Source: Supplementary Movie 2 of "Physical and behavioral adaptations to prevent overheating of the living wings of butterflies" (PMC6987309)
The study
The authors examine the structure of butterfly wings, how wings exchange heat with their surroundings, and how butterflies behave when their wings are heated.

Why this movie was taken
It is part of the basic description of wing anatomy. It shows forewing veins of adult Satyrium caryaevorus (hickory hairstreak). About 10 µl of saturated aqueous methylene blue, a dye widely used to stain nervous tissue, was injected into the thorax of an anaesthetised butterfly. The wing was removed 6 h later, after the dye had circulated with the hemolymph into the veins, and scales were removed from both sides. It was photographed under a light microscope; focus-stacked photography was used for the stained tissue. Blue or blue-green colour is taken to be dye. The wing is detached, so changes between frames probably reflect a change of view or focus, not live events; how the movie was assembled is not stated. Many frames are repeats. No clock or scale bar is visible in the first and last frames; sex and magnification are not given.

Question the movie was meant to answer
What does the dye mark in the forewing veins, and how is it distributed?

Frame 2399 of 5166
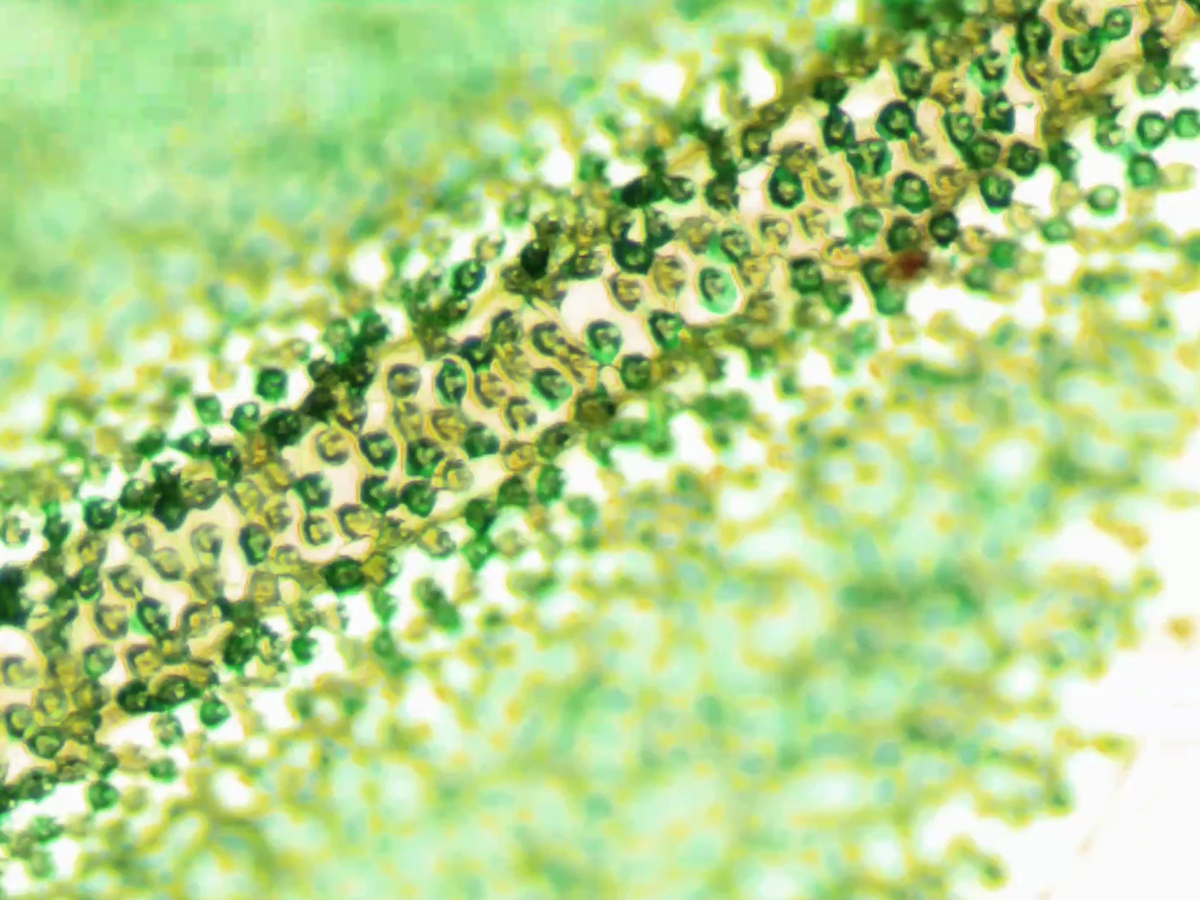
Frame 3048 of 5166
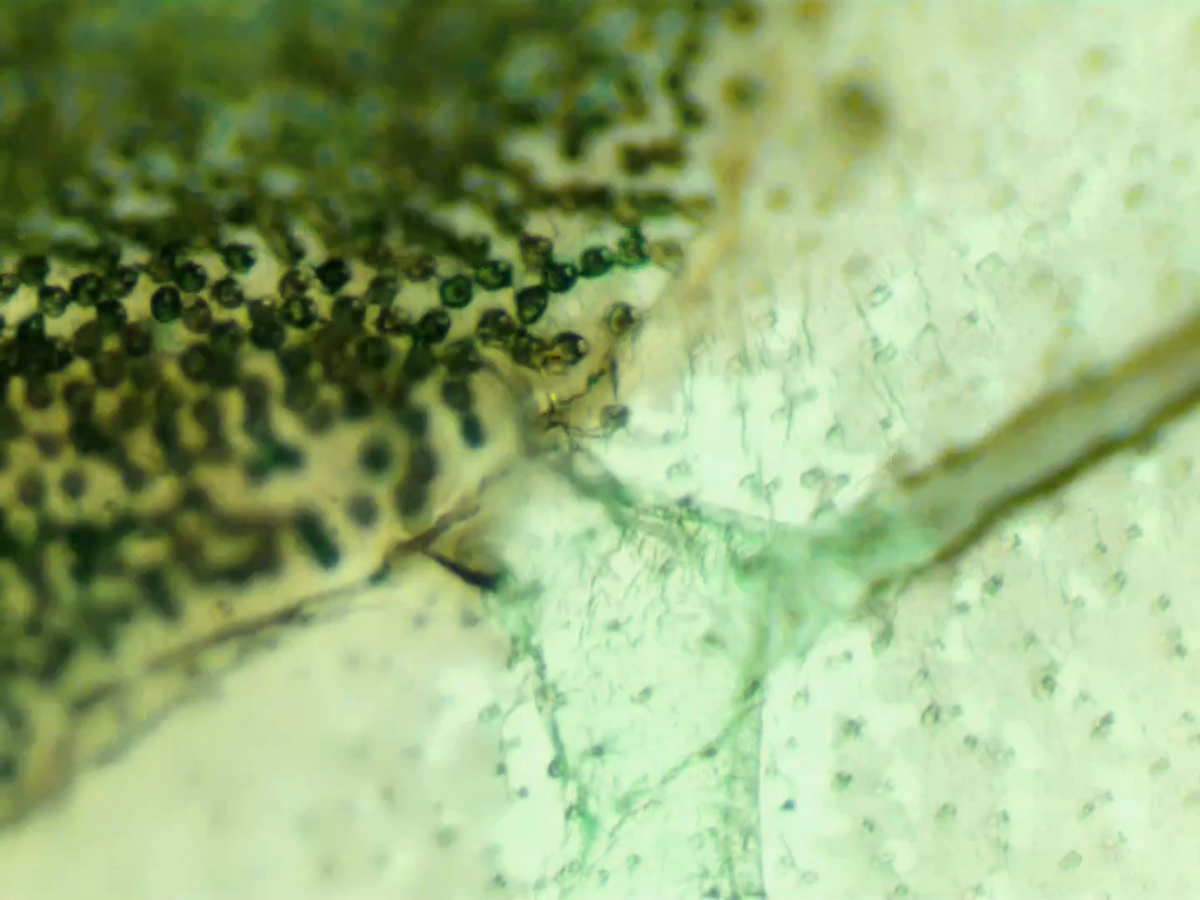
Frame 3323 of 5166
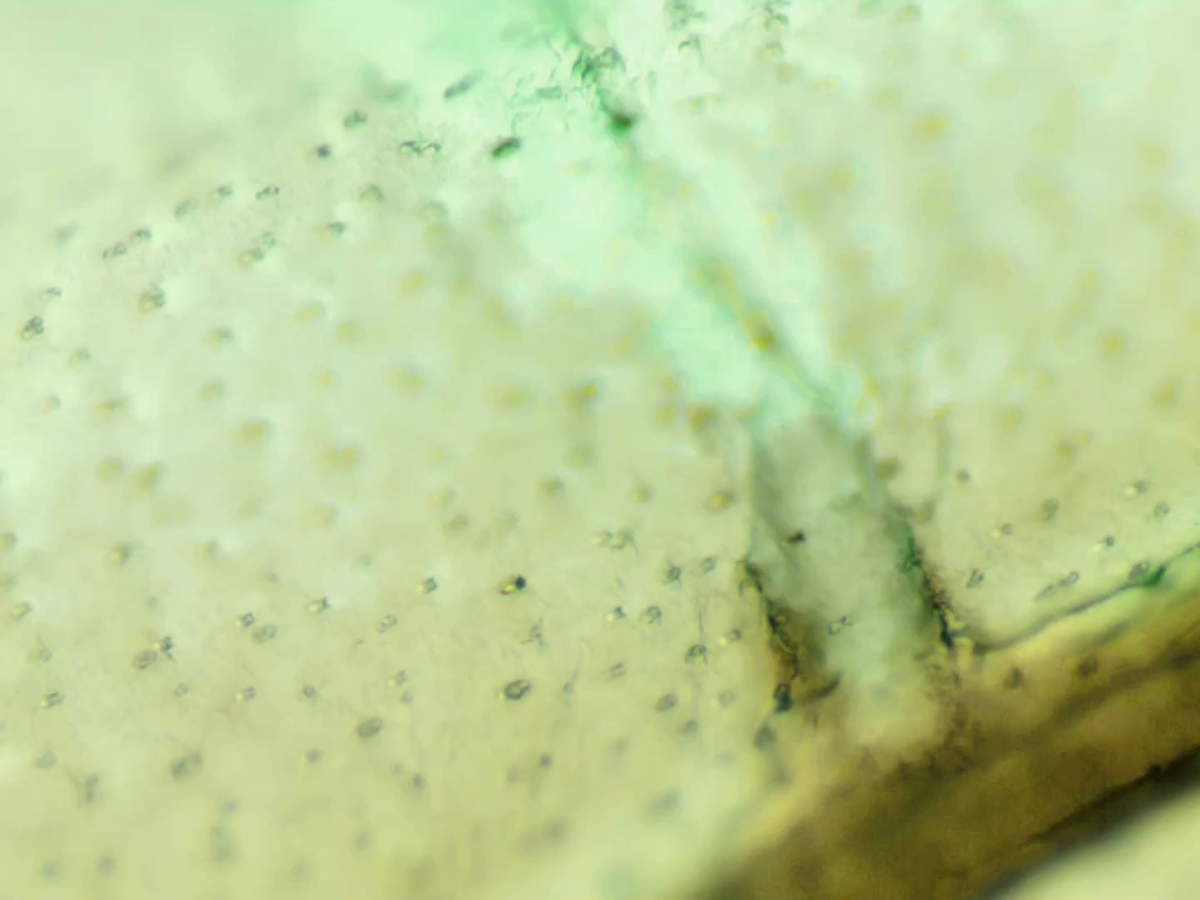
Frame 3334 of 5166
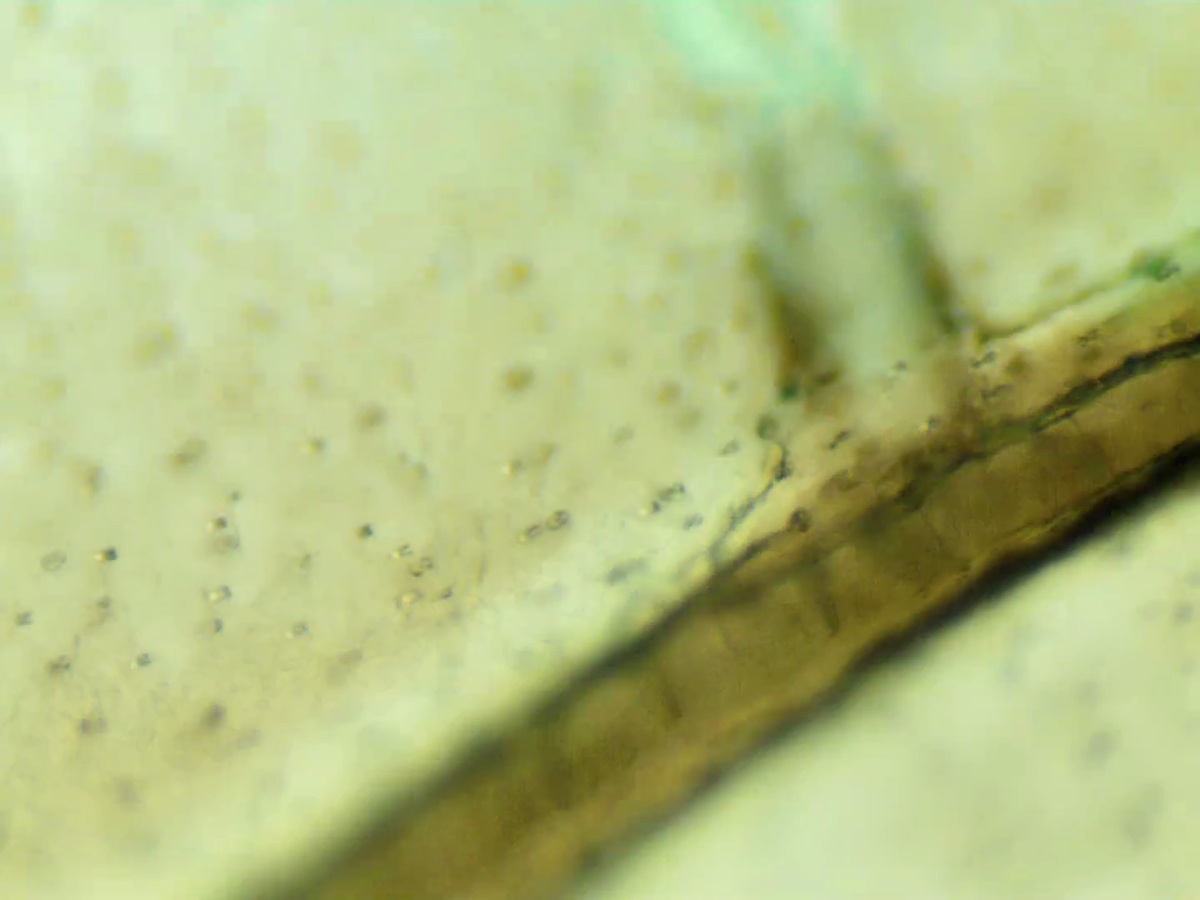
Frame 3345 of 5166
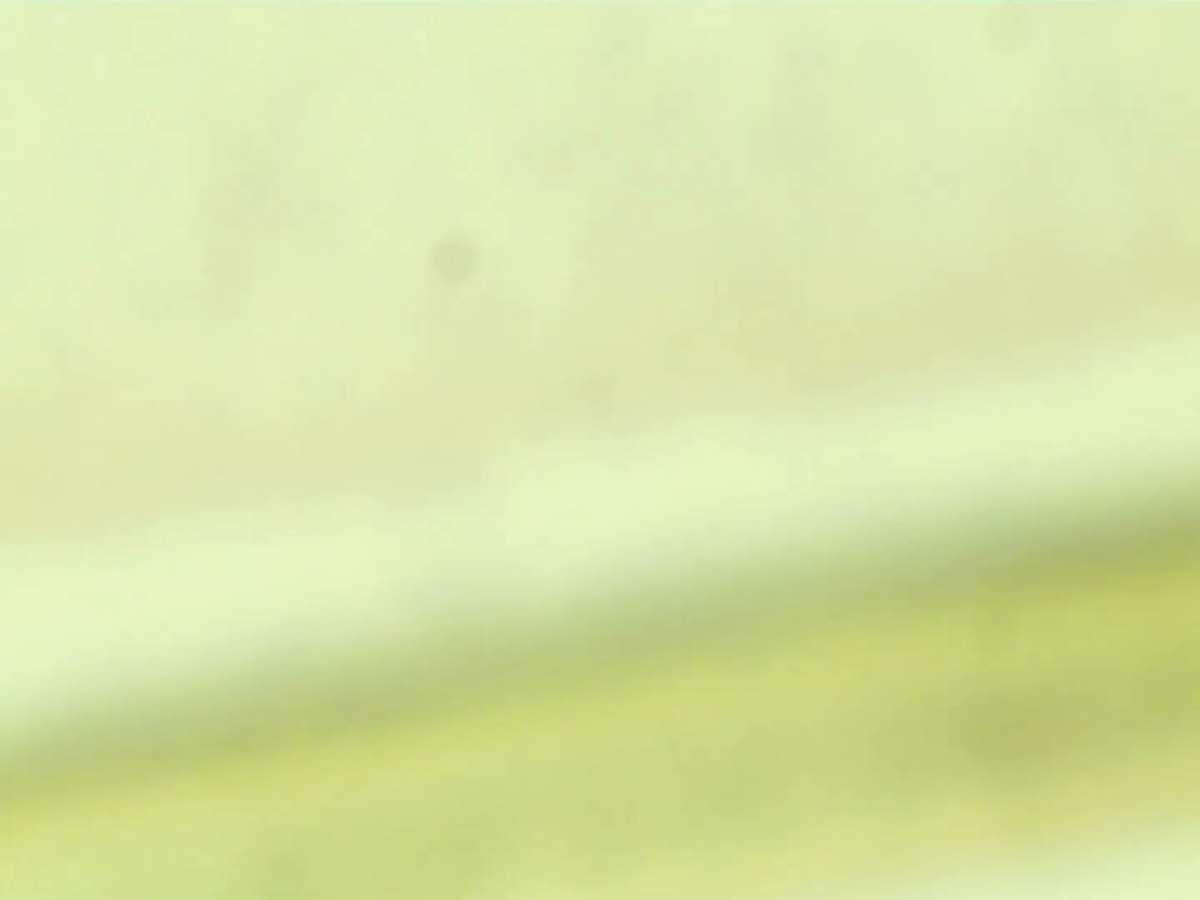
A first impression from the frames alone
Soft-walled, dye-rich junction and channel link the scent pad to a main vein: possible drain, pump site or flexible joint. Seen: a dark-walled vein loses its walls at the pad corner and opens into a pale, dyed, multi-armed junction. One arm continues as a broad dyed channel, which narrows to a dark-walled stub on a thick vein. Known from this study's living wings: hemolymph leaves the pad at this corner, and a related hairstreak has a beating wing heart at a similar junction. Inference: this is the pad's return path, perhaps with a contractile or elastic wall. Soft walls could also simply let the wing flex here. Dye weakens abruptly in the stub, so an open passage into the thick vein is not shown.

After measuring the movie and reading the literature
Pale junction is the reported wing heart
The pale, dye-filled junction at the corner of a hairstreak's scent pad (one wing) sits where the same paper marks a "wing heart", and the channel near it matches the crossvein the paper draws carrying blood from the pad back toward the body; no beating of this junction could be checked in this species.

Beating, muscle, an open passage and females could not be tested in this species with the files available; what follows is anatomy from one wing.

A scent pad is a living pocket between the wing membranes, bathed in blood that must leave by some route. The first reader saw, in a dye-stained hickory hairstreak forewing, a pale soft-walled junction at the pad's outer rear corner and a dyed channel leading to a thick vein, and suggested a drain, pump or joint.

The structures are there. A dark-walled vein loses its dark walls at the pad corner and opens into a green, multi-armed junction. A second view matches the first. Further on, a dyed channel narrows to a dark-walled stub on a thick vein, seen in two passes. Junction and channel views do not overlap, so their continuity is inferred. Green falls at the stub but stays above bare membrane; brown cuticle confounds this, so the passage is neither shown open nor closed.

The explanation is already in the paper. Figure 2d circles a "wing heart" at this corner in this species. Supplementary Figure 5c draws blood leaving the pad along the discocellular crossveins into the cubital vein, and the supplementary text says a wing heart drains the pad there. The channel is most likely the lower discocellular. The paper's stained-wing figure for this species does not show the junction.

A pump is visible in one white-M hairstreak. In Movie 5 the whole pale junction moves rhythmically, with a spectral peak 121 times the median at a period of 23 movie frames; pad and bare membrane reach about 5 there. Movie 4, the same footage processed, agrees, though its bare membrane reaches 16 against 40. The hickory hairstreak movies show no such peak in 4 of 4 segments, but they crop out the junction. Beating in this species rests on the authors' statement.

One comparison goes beyond the paper's text as read. One painted lady hindwing, a species without this pad, has a pale, strongly dyed crossvein meeting a dark vein. So a pale channel need not be a pad-specific organ. This is one wing, another species, in a white-saturated movie.

What remains is the wall itself. A pale wall might yield to a pump, or let the wing flex; neither is shown. Overall: observation confirmed, drain and pump already reported, contractile wall and joint untested, interest low.

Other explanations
1. General softness of crossveins: the pad merely uses a weakly sclerotised discocellular. One V. cardui hindwing (Movie 1, frames about 2892-3109) shows a pale, strongly cyan, ragged-edged crossvein joining a dark vein with no pad; Supp. Fig. 1d draws the V. cardui forewing crossvein as a very thin line. Plausible as the reason for the soft channel (about 0.55, n = 1 wing of another species); it does not conflict with a heart at the junction. Against: different wing, that movie is white-saturated.
2. Flexible joint only: desclerotised vein spots exist in insects (abstracts). Nothing here tests bending. Sole role about 0.05; additional role cannot be judged.
3. Fused, non-conducting vein: Lepidoptera veins can atrophy. Against: green in the channel and flow drawn there by the paper. About 0.07.
4. Focus, tear or descaling damage: about 0.05. Against: two views, and the living Fig. 2d wing has the same shape.
5. Dye leaked into membrane around the vein: plausible for diffuse edges; does not explain the missing dark walls.

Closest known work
Nearest: PMC6987309 (opened), same species and corner, wing heart and discocellular drain reported; left over is only the stained wall anatomy (pale wall, dark stub).
PMC8113907 (opened, passages): repeats that the pad has hemolymph channels and an endogenously beating wing heart; no wall anatomy in those passages.
PMC8444497 (opened, passages): Lepidoptera veins as fluid conduits, vein atrophy, and wing hearts that pump hemolymph into veins; no pad junction in those passages.
PMC10666447 (abstract in search only): desclerotised vein spots in mayflies; similar softening, other insects.
PMC10036482 (abstract only): wing circulation in grasshoppers.

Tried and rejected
Registering junction to channel to prove continuity: failed, views do not overlap. Looking for beating in S. caryaevorus Movies 6 and 7, normal and 6x segments: no beat-like peak at corner or exit vein in 4 of 4 segments, but junction cropped out. Colour-threshold search for pale dyed patches in all frames: rejected, because it missed the known junction in the main movie and fired on tint in Movie 1. Reading the dye fall at the stub as a blockage: rejected, brown cuticle confounds it. Looking for the junction in Supp. Fig. 2: not shown.

